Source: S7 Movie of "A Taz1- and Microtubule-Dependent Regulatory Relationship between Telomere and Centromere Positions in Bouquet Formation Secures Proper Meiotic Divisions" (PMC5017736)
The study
In Schizosaccharomyces pombe, the authors study how telomeres and centromeres change places at the spindle pole body (SPB, the yeast centrosome equivalent) in meiosis, and whether these positions matter for the meiotic spindle.

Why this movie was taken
It shows a living zygote lacking Bqt1 (bqt1Δ), a protein needed to connect telomeres to the SPB, and expressing Taz1Δmyb-Sad1, a fragment of the telomere protein Taz1 fused to the SPB protein Sad1 to tether it there. Companion movies show wild-type and bqt1Δ zygotes. Magenta: mCherry-Atb2 (α-tubulin, microtubules) and mCherry-Cut11 (nuclear pore component, nuclear periphery); the fusion construct, as described, also carries mCherry. Green: GFP-Sid4 (SPB). Single panel; deconvolved maximal projection of eight planes 0.4 µm apart, every 5 min, 25°C. The red printed label appears to be a frame counter (last number 0 to 29), giving about 145 min. No scale bar is visible in the frames supplied.

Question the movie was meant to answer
How do the microtubules, the SPB and the nuclear periphery behave during meiosis in this zygote?

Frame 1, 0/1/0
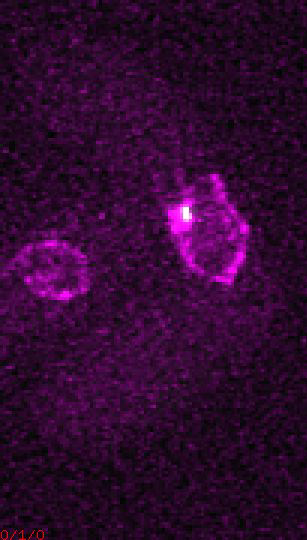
The zygote is about to take one diploid nucleus through meiosis, and its SPB has two jobs in turn. In wild-type prophase, Bqt1 and Bqt2 link telomere-bound Taz1-Rap1 to Sad1, an inner nuclear membrane protein at the SPB. The telomeres cluster there while dynein, working on cytoplasmic microtubules, pulls the nucleus back and forth by its SPB (horsetail movement). The SPB then duplicates, enters a locally opened nuclear envelope and builds the spindle inside a nucleus that stays enclosed. Without Bqt1 the telomere cluster is lost, and only about half of zygotes complete meiosis normally, apparently those whose SPB happens to touch a centromere (PMC5674143). Taz1 binds telomeres through a single Myb domain (PMC4839565), so the Δmyb fragment puts Taz1 at the SPB without its own grip on telomeric DNA. The zygote therefore shows what Taz1 at the SPB does when telomeres need not be there.

The zygote appears to be in late prophase or at its end. Cut11 outlines one large, angular nucleus, Sid4 marks one slightly elongated SPB focus on its edge, and no spindle bar crosses the interior. The strong mCherry patch beside Sid4 could be microtubules, the fusion or Cut11 gathered at the SPB, since all share the fluorophore. The smaller round nucleus lies in a neighbouring cell: faint cytoplasmic signal gives it its own outline, held in the bend of the zygote.

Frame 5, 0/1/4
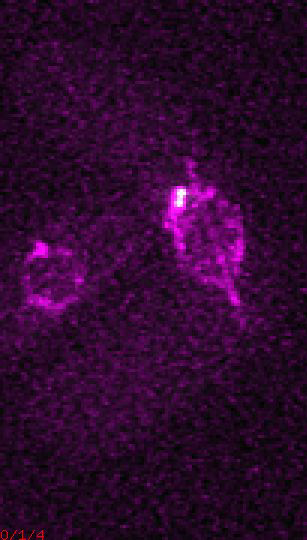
The zygote has left any horsetail stage and begins to extend microtubules from both ends of its nucleus. Over 20 min the SPB moves only from the nuclear flank toward one end, a small fraction of the cell's length, and the Cut11-outlined nucleus stays in place while going from angular to a smoother oval. In the companion wild-type zygote, imaged at the same interval, the prophase SPB often jumps by a quarter of the cell or more between frames. Such movement would have been seen here, so the nucleus is not being swept along by its SPB.

A spot appears just beyond the SPB-side end at about 15 min, and by 20 min thin mCherry projections leave the nucleus there and at the opposite end. These are probably microtubules. The far one starts well away from Sid4, so an aster centred on the SPB does not explain both, although the far one could still be drawn-out envelope. The mCherry patch beside Sid4 meanwhile spreads into a streak along the envelope.

Sid4 lengthens into two barely separated lobes, which fits an SPB that has duplicated. Cut11 still encloses the nucleus, and no bar joins the two lobes.

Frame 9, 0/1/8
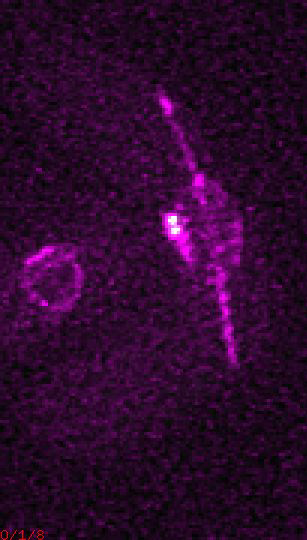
The zygote is building or extending long microtubule bundles whose visible ends are not at the SPB. From opposite ends of the nucleus, the two thin mCherry processes lengthen over about 20 min, while Sid4 stays on the flank, away from both bases. This makes simple SPB-anchored cytoplasmic microtubules an unlikely source for either. A single dynamic microtubule usually grows far faster, so a stable bundle elongating slowly is more likely, though 5 min sampling could hide turnover. A faint streak sometimes continues into the nucleus, so the two may form one array. In projection, it could lie over the nucleus or inside it, pushing out envelope. In other bouquet-deficient zygotes, microtubule arrays form in the nucleus without inserted SPBs (PMC8435293), and this array could be one of them.

Sid4 now shows two touching spots, already hinted at as lobes. This fits duplicated SPBs that have not separated into spindle poles. A short mCherry streak beside them could be microtubules or the fusion. Cut11 looks patchier, but the rim has varied too much to infer envelope opening.

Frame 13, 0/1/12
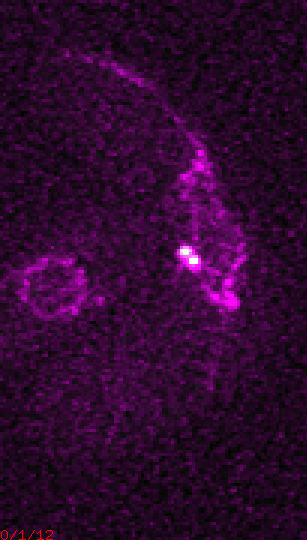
The zygote still shows no spindle between its SPBs, while its main microtubule array keeps remodelling away from them. One arm roughly doubles in length over about 20 min, thinning and bending along the cell cortex until it nearly reaches that end of the zygote. The opposite arm loses its thick part within the first 5 to 10 min, leaving a faint tail and a bright mass at the nuclear end. The arms no longer grow in parallel. A bundle sliding or thinning as its microtubules redistribute would fit, as would independent growth on one side and partial disassembly on the other.

Sid4 now resolves clearly into two bodies, supporting duplication. Their gap fluctuates without steady widening. The pair shifts along the nuclear flank, and the outer body stands off the Cut11 outline when they first resolve, with a short mCherry streak linking the pair to the nucleus. That suggests an SPB loosely held by the envelope rather than embedded in it. In other zygotes lacking the bouquet, defective SPBs detach from the nuclear membrane (PMC5674143). The nucleus tapers toward both arms, suggesting pulling or pushing on its envelope. A bundle assembled without SPBs at its ends therefore becomes likelier, though projection cannot show whether it is intranuclear.

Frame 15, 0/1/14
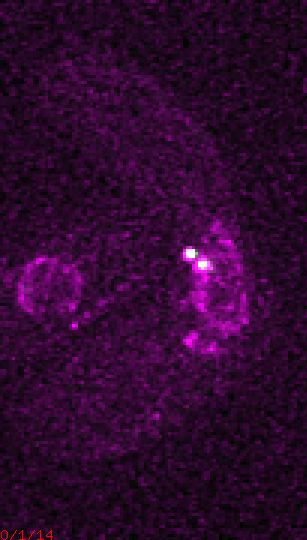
The zygote dismantles its long microtubule array abruptly, without its SPBs having separated. The long arm grew over tens of minutes but is gone within 5 min, leaving a small mCherry remnant near its base that then disappears too. The tubulin presumably returns to the soluble pool, but the cytoplasmic haze was there before and shows no cell-wide rise that would report it. The bundle leaving the imaged planes is less likely. Slow elongation followed by rapid loss resembles late anaphase spindle breakdown, so this was possibly a spindle-like bundle built without SPBs at its ends, though collapse of a cytoplasmic bundle remains possible.

As the array goes, the nucleus loses its drawn-out taper, shortens in two steps and shifts toward the short-arm side, supporting the idea that the bundle was deforming the envelope. Cut11 briefly outlines a small lobe at the retreating end, but no second nucleus persists.

The two Sid4 bodies stay close together, but they now point away from the nucleus: the inner one touches the Cut11 rim and the outer one stands off it. An mCherry streak runs from the inner one along the nuclear flank, either new microtubules or envelope.

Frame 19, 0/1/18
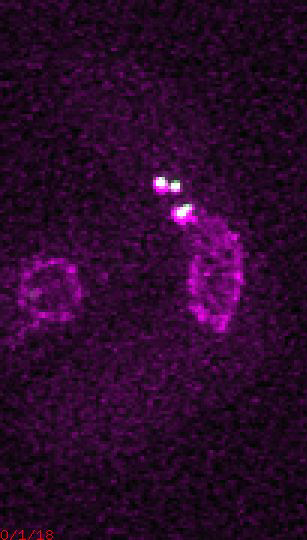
The zygote's SPB cycle has advanced without nuclear division. Each of the two Sid4 bodies resolves into a close pair, the outer one first and more clearly, giving four foci beside one undivided nucleus. This fits SPB duplication for meiosis II, and strengthens my reading of the vanished array as a meiosis I spindle that formed and broke down without its SPBs at the ends. Breakage is an alternative, because undivided SPBs have been seen to fragment late in meiosis in other bqt1Δ zygotes (PMC5674143). An orderly two-from-each split favours duplication but does not prove it.

The SPBs also move toward the nuclear tip, and the outer pair ends up clearly beyond the Cut11 outline while the inner pair stays at its edge. The gap between pairs roughly doubles over the first 10 min or so, then levels off, with no microtubule bar spanning it. Weak anchorage to the envelope is therefore likelier than spindle-driven separation, though a thin membrane link could go unseen. Compact mCherry travels with each SPB, favouring the Sad1 fusion over microtubules there, and one member of the outer pair carries more of it than the other.

The flank streak fades and the nucleus rounds into a smooth oval. Diffuse mCherry within it could be nuclear tubulin, or Cut11 projected from the nuclear surface.

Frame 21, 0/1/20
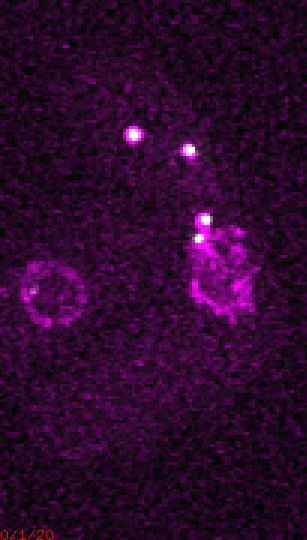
The zygote's four SPBs now part ways: the outer two scatter into the cytoplasm, while the inner two stay with the undivided nucleus. Over 10 min the two Sid4 bodies of the outer pair separate to roughly four times their earlier spacing and move well away from the Cut11 rim, so the levelling-off I described earlier was only a pause. No microtubule bar joins them, so a spindle is probably not separating them. Cytoplasmic microtubules too faint to detect could be pulling them, or they may be drifting untethered. Both keep compact mCherry, consistent with Sad1 staying on SPBs that have lost the nucleus, perhaps with a scrap of membrane.

The inner pair separates later and less, with mCherry between its bodies and a streak running from them obliquely across the nucleus. This could be a meiosis II microtubule array contacting those SPBs, or a fold in the envelope. The nucleus shortens and its outline becomes ragged, which fits internal forces or envelope remodelling, but it has not divided.

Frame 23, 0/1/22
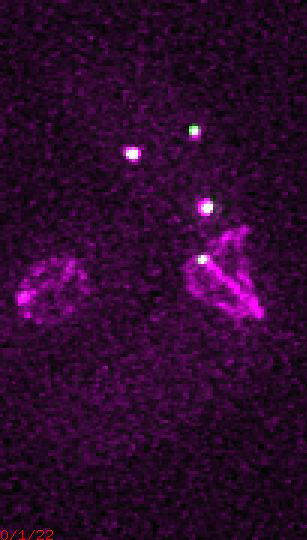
The zygote now appears to build a meiosis II microtubule bar inside or across its undivided nucleus, with an SPB at only one end. The upper of the two inner Sid4 bodies leaves the Cut11 rim, mostly in the first 5 min. The mCherry between the pair is lost, and three of four SPBs now lie in the cytoplasm. The fourth stays at the envelope. From it the oblique streak brightens and straightens to the opposite nuclear tip, where no Sid4 is seen. This makes my alternative of an envelope fold less likely.

The nucleus becomes angular along the bar, with another corner drawn out near its upper end, suggesting microtubules push on the envelope. The SPB may nucleate the bar, or merely sit beside a self-assembled one. One SPB of the outer pair loses nearly half its mCherry in the last 5 min while keeping its Sid4, so the fusion may be leaving it.

The smaller nucleus, in the neighbouring cell, starts an ordinary division and serves as a contrast. Its dim Sid4 signal lies on a short mCherry bar that then spans the nucleus, and by the end a dim focus can be detected at each end of it. The neighbour's SPBs thus become spindle poles while the zygote's do not.

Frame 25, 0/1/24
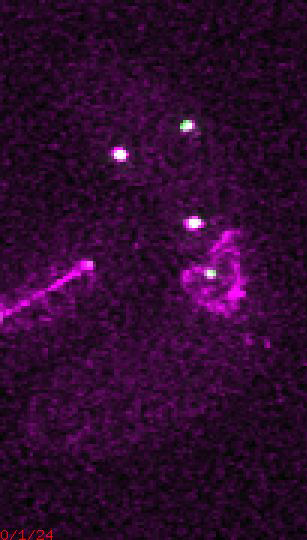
The zygote's meiosis II bar has come apart without dividing the nucleus, much as the meiosis I array did. The streak from the remaining SPB is gone within 5 min, leaving a compact mCherry piece just beyond the former nuclear tip that fades to faint specks. This is probably a microtubule remnant, perhaps with pinched-off envelope. As the force goes, the nucleus retracts from that tip and becomes a notched, uneven oval. The last SPB lies in the notch with less mCherry around it, suggesting that some of its signal came from microtubules. The other three SPBs stay off the Cut11 rim.

The neighbouring cell's nucleus behaves differently: its bar carries a Sid4 focus at each end at 115 min, elongates beyond the field, and its envelope narrows around it, as in anaphase. Its Sid4 is much dimmer than the zygote's but plainly marks the poles. A bipolar spindle is therefore detectable under these conditions, which makes it more telling that neither of the zygote's arrays had one.

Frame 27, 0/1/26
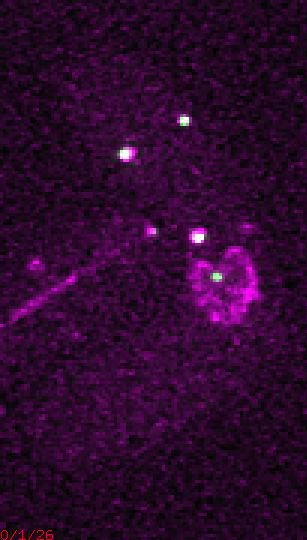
The zygote's main nucleus relaxes after its failed meiosis II, with no new bar and no division. The drawn-out corner near the upper end retracts within 5 min, leaving an mCherry spot outside the rim that then fades, probably a scrap of envelope or a microtubule remnant. Cut11 now marks a rounder, notched nucleus. The last SPB stays in the notch and loses about half its remaining mCherry while keeping its Sid4, so local microtubules and perhaps part of the fusion are going. The three cytoplasmic SPBs keep theirs and move little, the nearest one drifting slightly toward the nucleus.

The neighbouring cell's bar keeps extending, and its leading pole carries its Sid4 focus with hooked mCherry, perhaps envelope dragged behind the pole. The bar stays bright in its middle but thins to almost nothing toward that pole, as in late anaphase, where microtubules overlap only at the midzone. This is a normal-looking spindle driven by its own SPBs, running beside a zygote whose SPBs no longer connect to one another or to any array.

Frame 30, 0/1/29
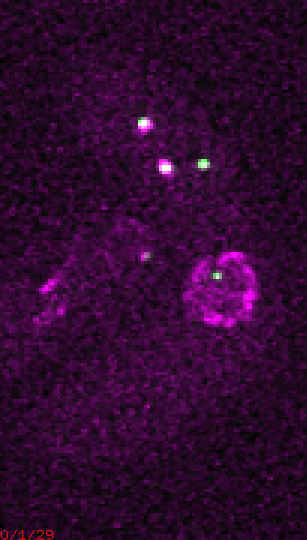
The zygote ends the movie with one undivided nucleus, no spindle bar and three SPBs in the cytoplasm. As the nucleus rounds up, its notch becomes shallower and Cut11 forms a more regular rim, which fits an envelope relaxing once microtubule force is gone. The fourth SPB still overlaps it near the remaining dent, and its mCherry is no longer detectable above the surroundings although Sid4 persists.

The three loose SPBs do move now, in separate steps: one drops toward the nucleus in the first 5 min, then the one nearest the nucleus jumps away to join it, and the third shifts last. Weak cytoplasmic microtubules or drift could do this; no array connects them. The first loses mCherry relative to Sid4, perhaps as the fusion comes off. In this zygote, at least, Taz1 placed at the SPB did not secure bipolar spindles.

The neighbouring cell's bar vanishes within 5 min, and faint curved mCherry appears near its Sid4 focus. This fits spindle breakdown and a daughter nucleus re-forming, so the neighbour has completed a normal-looking division. Brighter short streaks farther back in that cell could be the sister's envelope or new microtubules.

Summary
In wild-type meiosis, SPBs embed in the nuclear envelope and form the poles of a spindle inside the enclosed nucleus. In this zygote, SPBs and microtubules become uncoupled. The SPB focus is two-lobed by about 20 min and clearly two bodies by 45 min, still close together beside the nucleus and only loosely on its rim. Meanwhile an array with no SPB at its visible ends appears at about 15 to 20 min, deforms the Cut11-marked envelope and collapses at about 65 to 70 min, without lasting nuclear division. By 90 min there are four SPB foci, the outer pair outside the nucleus. A second bar, touched by one SPB at most, spans the nucleus at 110 min and is gone by 115 min. At 145 min one round nucleus remains, with three SPBs in the cytoplasm and one overlapping it. A neighbouring cell divides normally from about 105 min, with Sid4 at both spindle ends.

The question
The movie answers partly. The main behaviour is clear: microtubule arrays assemble and break down twice, SPBs multiply to four but never form two spindle poles, and the nucleus deforms, recoils and stays undivided. Clocks 0/1/8 to 0/1/14 show the first array, 0/1/14 to 0/1/22 the SPBs leaving, 0/1/22 to 0/1/24 the second bar, and 0/1/29 the outcome. The companion wild-type zygote builds bars with Sid4 at both ends in both divisions. The companion bqt1Δ zygote builds one bar with its SPBs at a single end, so here the first array is even less connected to the SPBs.

Why it fails is not visible. About half of bqt1Δ zygotes divide well, apparently when a centromere touches the SPB (PMC5674143), and the SPB stays uninserted when neither contact is available (PMC8435293). This SPB may have had neither, but telomeres and centromeres are unlabelled. One zygote cannot show whether the fusion helps, harms or does nothing. Projection and shared mCherry leave uncertain whether arrays are intranuclear, whether the envelope opens, and what surrounds each SPB.

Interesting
1. Both arrays lack paired SPB poles, yet grow and collapse in sequence. They may be self-assembled spindles still following the meiotic cycle, as reported in other bouquet-deficient zygotes (PMC8435293). I am moderately sure. Imaging Ase1 and kinetochores with separately coloured tubulin and envelope would test this, with electron tomography to locate the microtubules.

2. Two SPB bodies become four although one is already off the nuclear rim. Duplication may not require firm envelope insertion. I am fairly sure of the four foci, less of their origin, since SPBs can also fragment in bqt1Δ (PMC5674143), or of complete detachment, since thin membrane could still link them. Correlative electron microscopy would settle both.

3. Each SPB pair splits into one body rich in mCherry and one poor: late on, the two rich ones stay bright in the cytoplasm, one poor one keeps roughly a third as much, and the nuclear one falls to background. The fusion may be shared unequally, perhaps by SPB age. I am unsure, because tubulin and Cut11 share the colour. A separately coloured fusion and an SPB-age reporter would test it.

